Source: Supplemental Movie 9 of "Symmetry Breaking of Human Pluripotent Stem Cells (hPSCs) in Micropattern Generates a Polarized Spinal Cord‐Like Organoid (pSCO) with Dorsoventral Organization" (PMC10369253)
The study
The authors grow human embryonic stem cells (H9) on round micropatterned spots of Matrigel, treat them for 3 days with SB431542 and CHIR99021 (neural and caudal induction), then lift the colonies off and culture them in suspension with bFGF to make spinal cord-like organoids. They compare spots of different diameters.

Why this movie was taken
It follows one 3D structure after detachment from a large spot (500 µm according to the text; the size is not printed in the frames). Bright field, no fluorescent marker, probably a live-imaging system with a 4x objective. A timeline runs from detachment (0) to 72 h, with red triangles marking the recording time. Left panel: 0 to 24 h, one frame every 10 min. Right panel: from 24 h towards 72 h, one frame every 20 min (its label says 24 h recorded, which does not match the timeline). The panels appear to play one after the other (14 s, then 12 s). Scale bar length is not stated.

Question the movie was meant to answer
What happens to the shape and size of the structure after it is detached?

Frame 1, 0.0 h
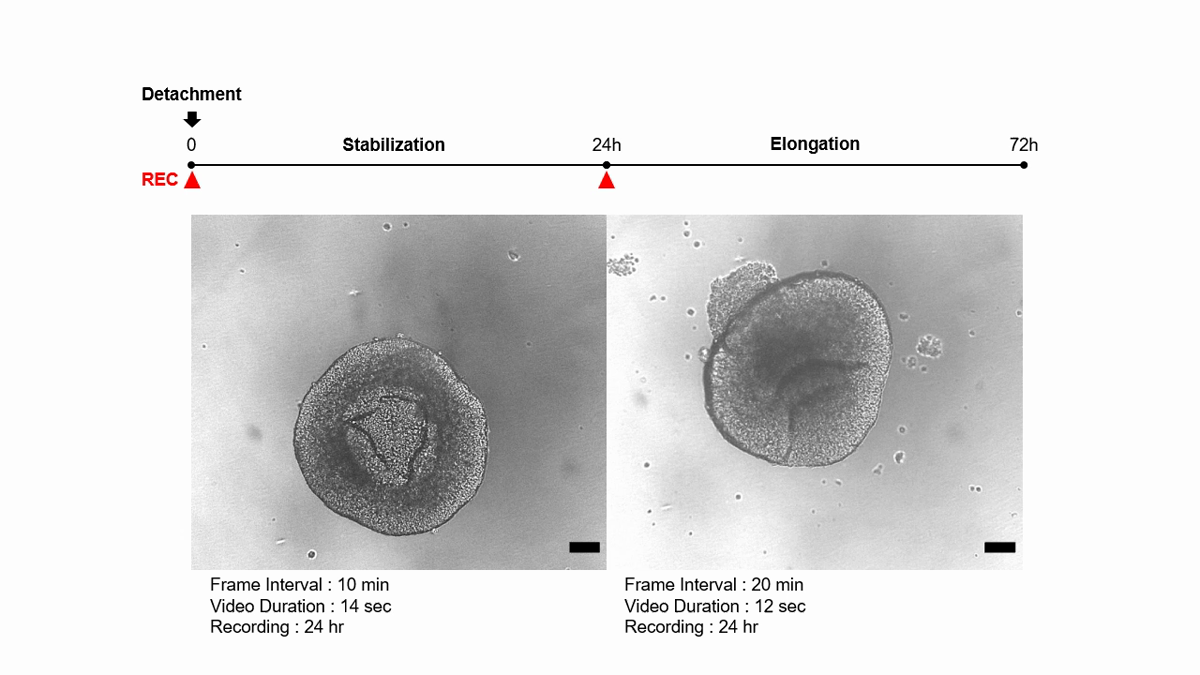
The system is a coherent sheet of human stem cell-derived progenitors just released from its round Matrigel spot. Three days of SB431542 have blocked Activin/Nodal/TGF-β receptors, while CHIR99021 has inhibited GSK3 and so raised Wnt/β-catenin signalling. In other work this combination steers pluripotent cells toward caudal neural, often neuromesodermal-like, progenitors. Bright field cannot confirm their identity here.

On the spot, integrin attachment to the matrix resists the pull of actomyosin transmitted through cell-cell junctions. Detachment removes that anchorage, so the tissue should be free to contract, curl and fold, with bFGF supporting the progenitors in suspension. The experiment asks whether a colony this wide closes into one compact body, and whether it then lengthens along a single axis.

At release the colony is still a broad, nearly circular disc, keeping the geometry of its pattern, and its smooth, continuous edge with few loose cells nearby shows that cohesion survived lifting. Its thickness is uneven: a denser ring surrounds a paler centre framed by dark, angular lines. The margin has probably begun curling inward, leaving an uncovered centre, although creases or pre-existing ridges could look similar. No axis of elongation is evident yet.

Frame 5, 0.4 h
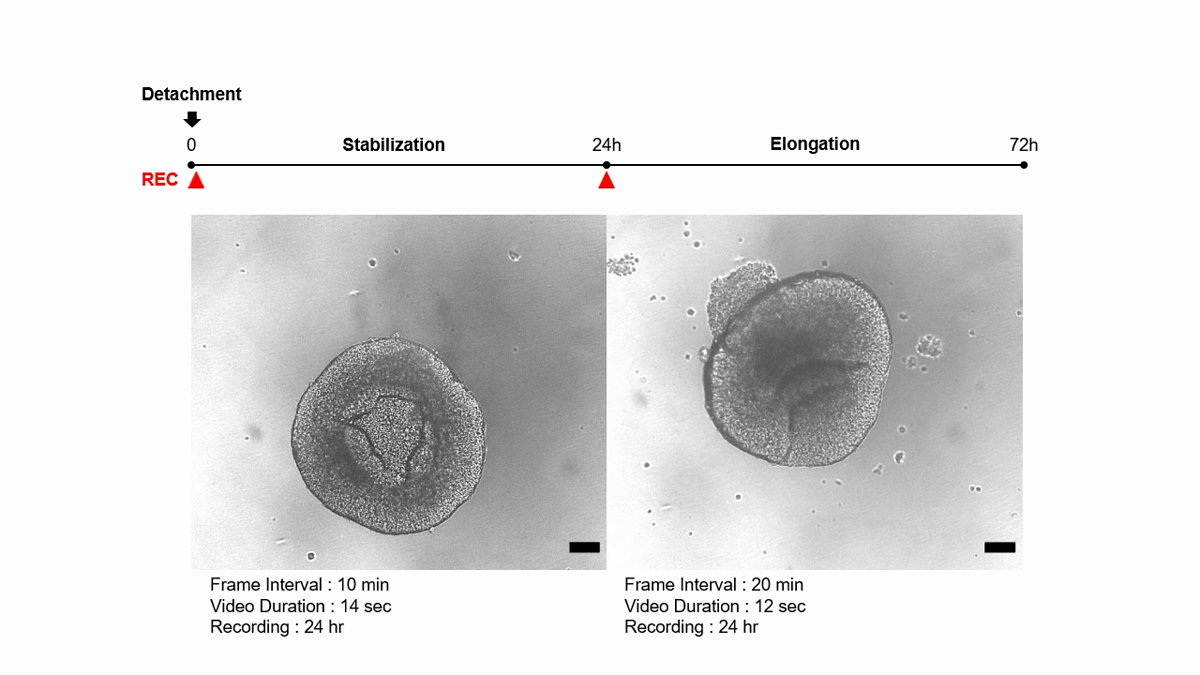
The colony is holding together as a free sheet and has barely changed shape in this first quarter of an hour. Its diameter and near-circular outline are essentially the same, and the pale centre is still open. The dark lines framing that centre keep their angular layout. The one on the right sits very slightly further inward and now joins the upper line more continuously, which would fit a fold edge creeping over the centre, but the change is too small to be sure of.

This stability suggests that any fast elastic recoil, which in other epithelia takes seconds to minutes after release, was over before recording began. Further closure would then depend on slower work: actomyosin contraction, junction remodelling and cell rearrangement, which typically take hours. The lack of shedding suggests that cell-cell adhesion is carrying the load without the matrix. There is still no axis of elongation.

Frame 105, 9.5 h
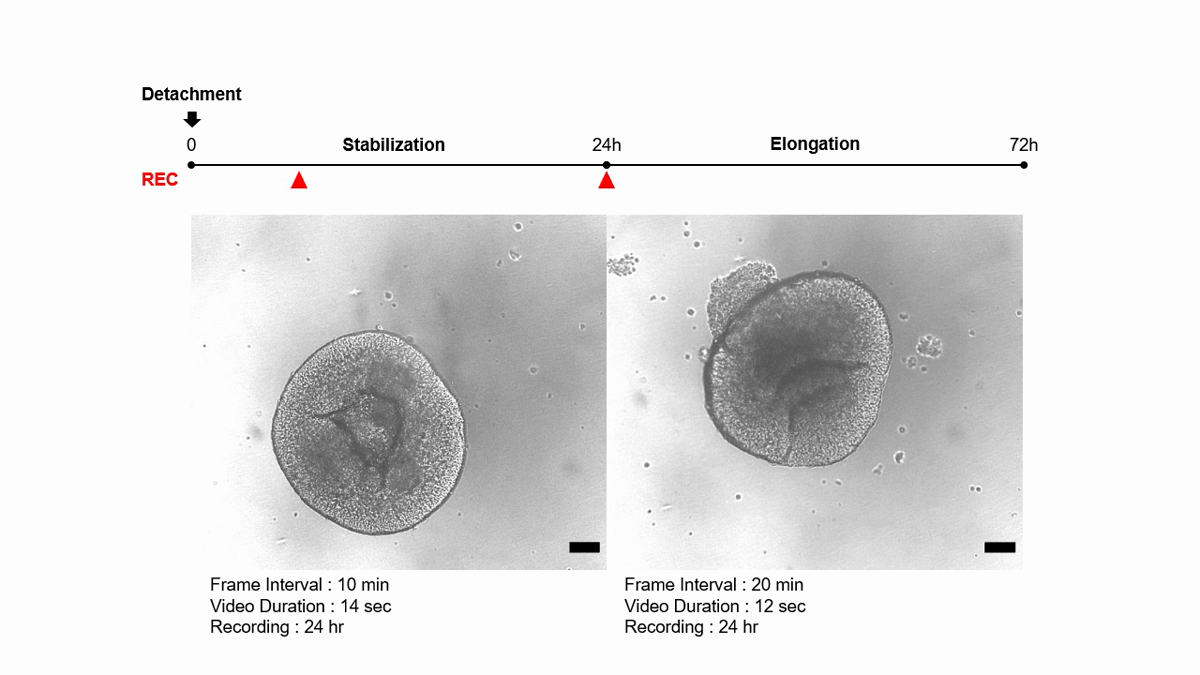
The colony is closing over itself from the inside. The folds around the pale centre have drawn together, shrinking the opening to a small, three-cornered gap by about 6 h on the movie's own timeline. Its left and lower corners now taper into single dark lines, probably where neighbouring fold lips have met. Closure is gradual, supporting the earlier guess of a creeping fold edge and slow active remodelling. Actomyosin contraction along the lips and spreading cell contacts could drive it, though thickening of the floor could also obscure the centre.

The outer diameter barely changes, so the colony is not simply shrinking as a whole; cells are probably redistributing inward within a stable outline. The dense ring has broken into patches, consistent with uneven thickening, although focus may contribute. The rim has become smoother, as expected if tension and cohesion are rounding the free edge. The few rounded cells nearby indicate little loss, and no axis of elongation has appeared.

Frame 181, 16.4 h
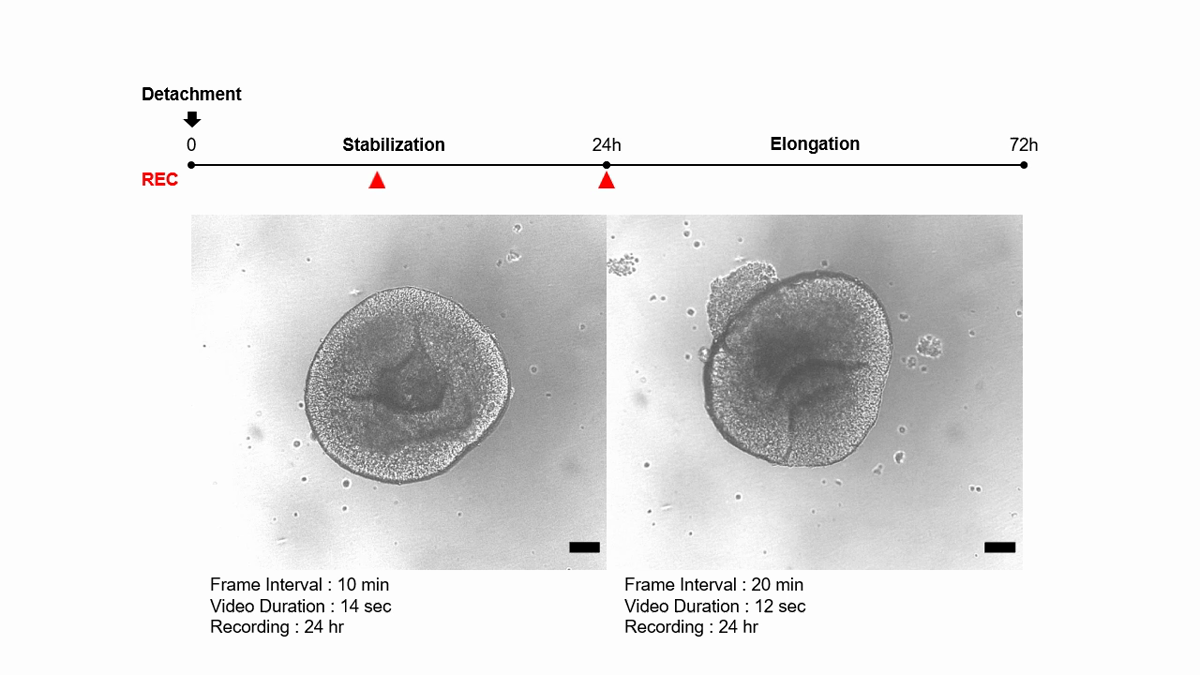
Over roughly 6 to 11 h on the movie's own timeline, the colony is thickening at its centre more than it is closing its gap. The fold lips still frame an opening of similar size, now more many-sided, but its pale, speckled floor has steadily darkened, so light is probably crossing more cell layers. Cells piling up or dividing beneath the opening, or tissue sliding under the lips, could each do this; a tilt or focus change could add to it. This shifts weight from my earlier picture of lips simply drawing together toward the floor-thickening alternative.

The whole body has also turned clockwise by about a quarter turn, with the tapered fold corners and dense patches moving together. That coherence shows the tissue behaves as one cohesive solid, free of any fixed anchorage; the turning is probably passive, from medium flow. Outer size is nearly constant, and the slight change in its longer direction follows the rotation, so it is not elongation.

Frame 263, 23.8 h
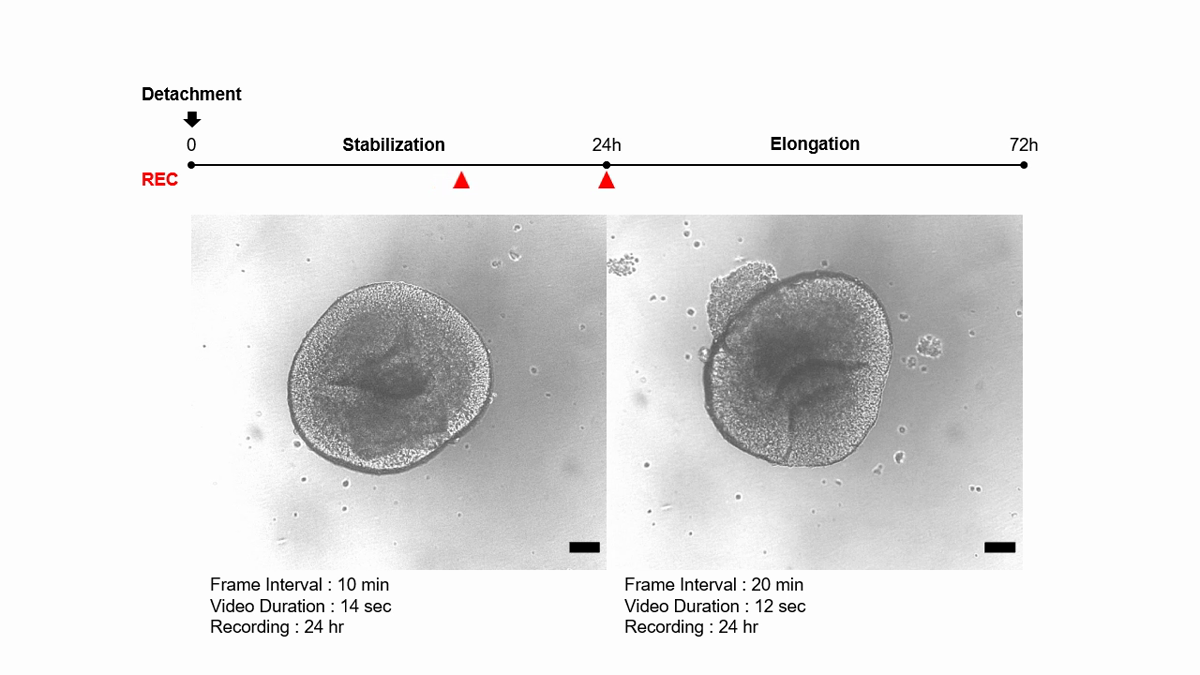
Between about 11 and 15.5 h on the movie's own timeline, the colony fills in its central opening while keeping its overall size. The floor first darkens until it is hard to tell from the fold lips, and the many-sided gap then flattens into a dense wedge that still tapers into the same two creases. This supports thickening beneath the opening, now probably with the lips closing in as well. Bright field cannot show whether the lips have fused or merely overlap, or whether a lumen lies beneath.

The dense patch below the wedge spreads toward the margin and gains sharper, angular edges, so tissue is probably still folding or stacking there. The nearby border looks darker and broader, as a steeper, thicker rim would, although a slight tilt could do the same.

The quarter turn has not continued; the body only drifts slightly, in keeping with passive motion. With its diameter nearly constant and no lasting long axis, the tissue is reorganising internally rather than elongating.

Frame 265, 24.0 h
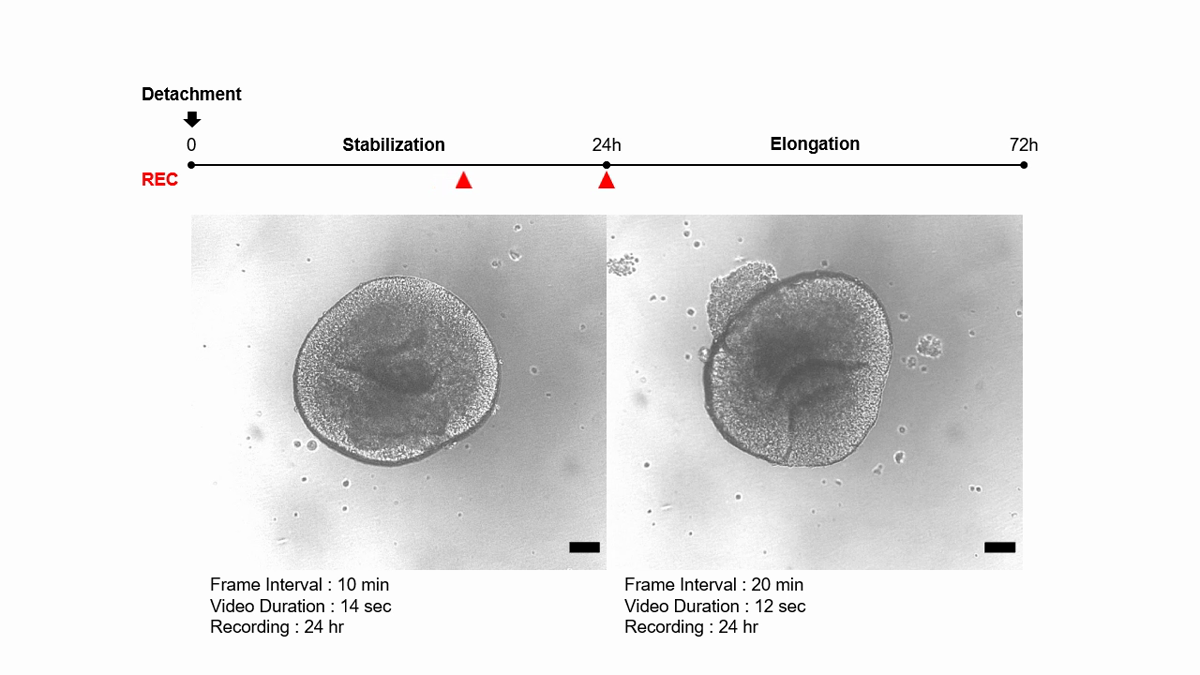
The tissue has mainly shifted and turned as one loose body; I see no new folding. In roughly ten minutes on the movie's own timeline (about 15.6 to 15.7 h), it moves about a twentieth of its diameter and rotates clockwise by around ten degrees, while the loose cells around it stay put. This is therefore real movement of the organoid rather than stage drift, and the free body was probably nudged or settled in the medium.

The central wedge looks rounder and the dense patch beneath it has a flatter lower edge. Such quick changes, arriving with the movement, are better explained by a slight tilt than by cells rearranging. The patch nevertheless keeps its straight, angular sides, and the creases and wedge survive the turn, so the folded architecture is stable and cohesive. Outer size barely changes, and there is still no convincing elongation.

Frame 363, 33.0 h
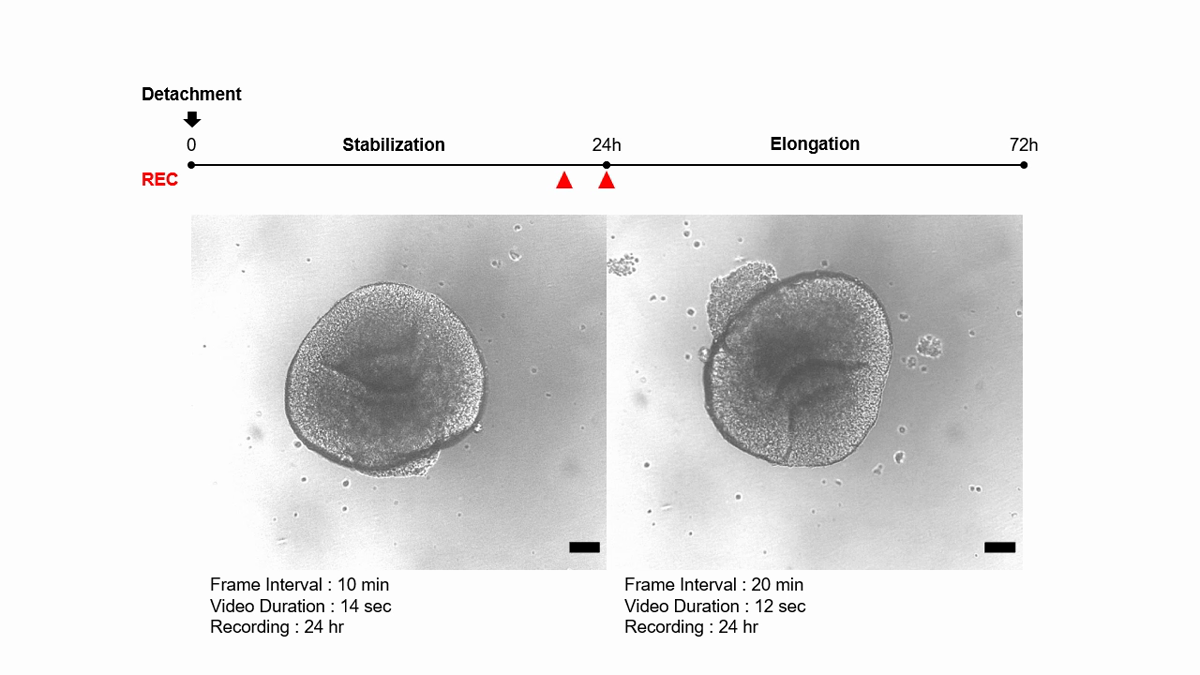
The organoid is separating a looser flap of tissue from its main body. Between about 15.7 and 21.6 h on the movie's own timeline, a dark fold line extends inward from the margin beside the square-edged patch and crosses it, becoming the body's new rim. By about 20.5 h a pale, granular lobe projects beyond it, and it then grows more obvious, to about 7% of the body's diameter. The patch had kept its straight edges for hours before this, so it was probably a real overlapping layer.

Actomyosin tension could be drawing the main epithelium's edge inward past this layer, or the layer could be sliding outward. Its loose texture suggests weaker cohesion, but bright field cannot tell living progenitors from shed or dying cells.

Centrally, the wedge narrows while its left crease sharpens, consistent with further lip closure, although fusion remains unproven. The body's width hardly changes, and the small lobe is a local protrusion, not axial elongation.

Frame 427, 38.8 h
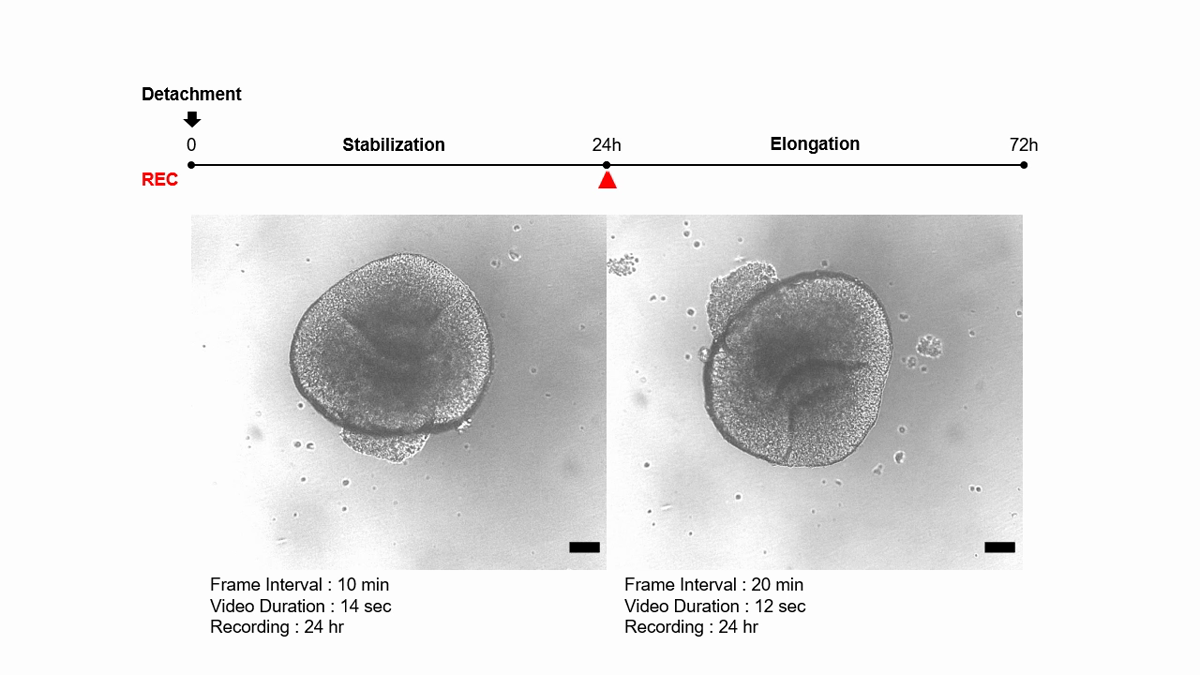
The organoid is pushing its looser lobe further clear of the main body, which otherwise keeps its size. Between about 21.6 and 24 h on the movie's own timeline, the lobe's reach beyond the dark rim grows by a little over half, from about 7 to 11% of the body's diameter, while the body's width hardly changes. Tissue could be sliding out from beneath the rim, or the rim could be retracting locally, although proliferation and a slight tilt could contribute.

The rim has smoothed into one continuous arc, probably under tension, and the central wedge keeps its two creases, so the fold remains stable while the body drifts and turns clockwise by nearly twenty degrees.

The second recording, just starting, shows the same lobe and creases in matching order, turned by over a third of a circle. The lobe therefore stayed attached across the change of recording. It now reaches about two-thirds farther than in the last image of the first recording, so either some unrecorded time has passed or the turned body shows more of it. There is still no axial elongation by 24 h.

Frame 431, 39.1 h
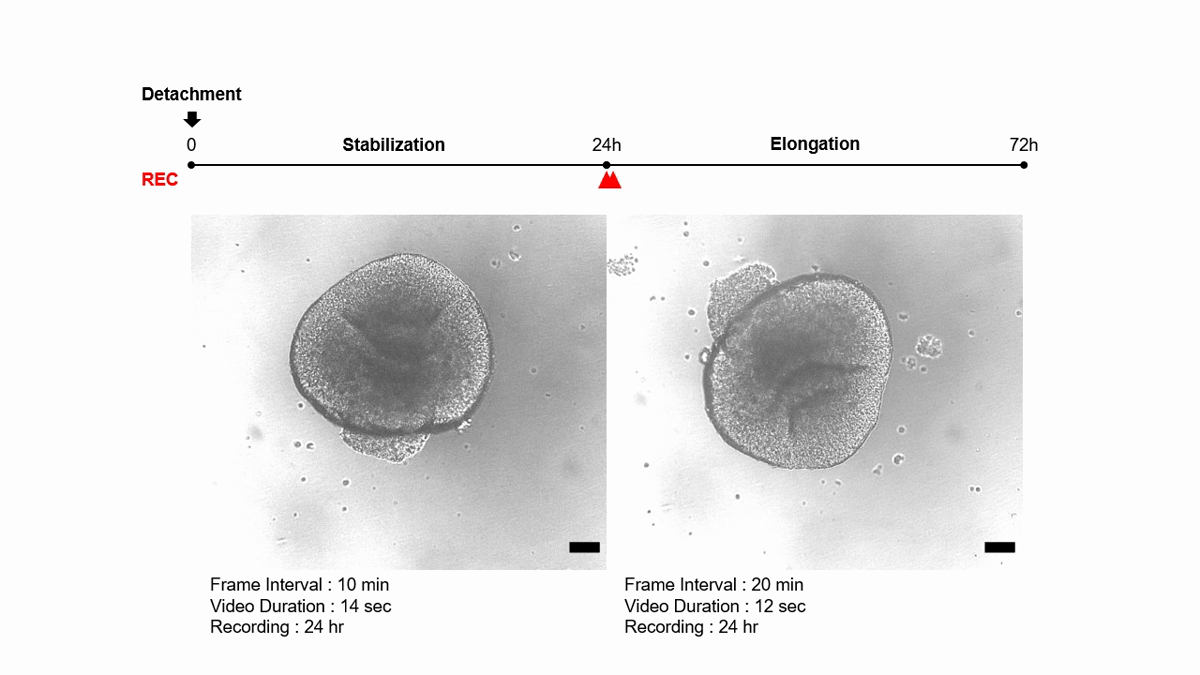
The organoid shows no clear change of shape at the start of the second recording. Within a single image interval (about 20 minutes, just after 24 h on the movie's own timeline), the crease that ran from the central wedge to the free edge loses contrast in its outer stretch, leaving a short dark stub inside the paler peripheral tissue, and the small hooked fold where the rim meets the lobe becomes fainter. Shallow outer folds could be flattening or pressing shut under edge tension. However, the whole field brightens at the same step and the body shifts slightly, so a change of lighting, focus or tilt explains so abrupt a loss at least as well.

The inner creases keep their arrangement, so the deeper fold is the more robust feature. The lobe remains attached and does not advance measurably. The body's width and length are essentially unchanged: the period labelled elongation has begun, but the tissue is not yet elongating.

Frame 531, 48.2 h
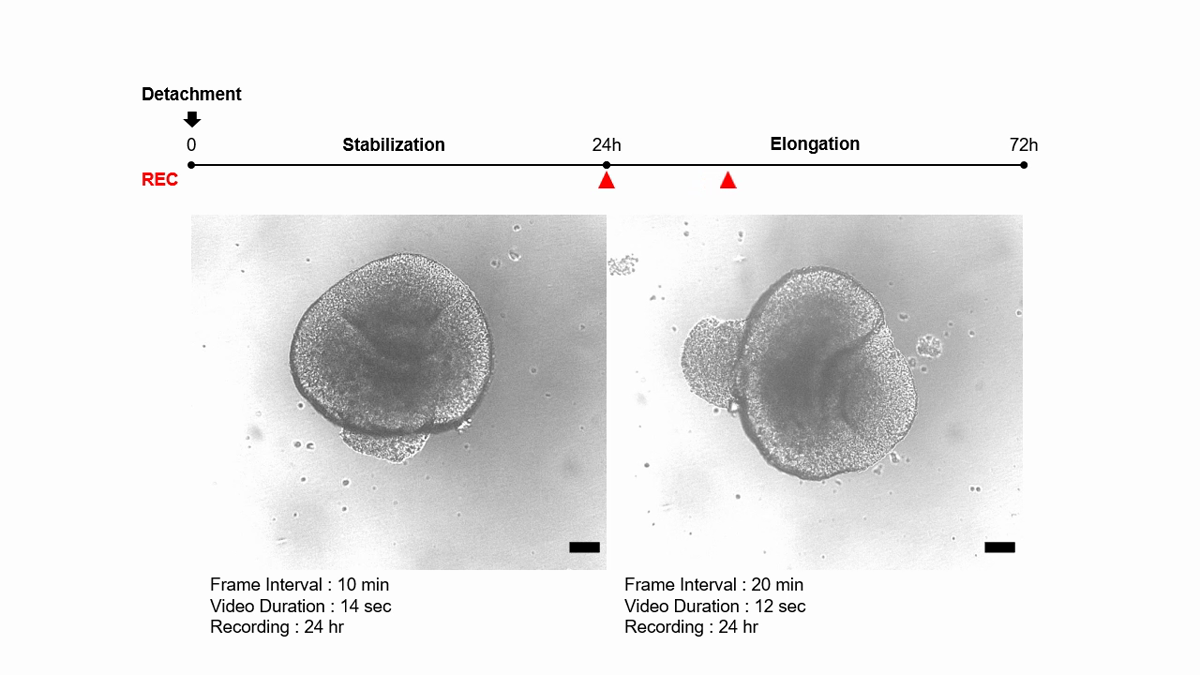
The organoid is becoming asymmetric as its fold deepens into its edge and its lobe rounds out. Between about 24 and 38 h on the movie's own timeline, the crease nearest the free margin lengthens outward, reaches it by about 34 h and notches it, so tissue beside the notch bulges as a separate shoulder. Tension along the fold could pull the rim in while neighbouring tissue grows or slides outward. The lobe, still attached, now projects about 40% farther, with a smooth curved edge, so it is more cohesive than I suggested from its loose texture.

This outgrowth lengthens the whole structure along the lobe's axis by nearly a tenth. The main body itself changes by only one or two per cent both along and across that axis, so it is not stretching. The body and lobe turn anticlockwise together by over a tenth of a circle, probably passively.

The other crease's outer stretch reappears, then shortens again, so its earlier disappearance was not permanent sealing.

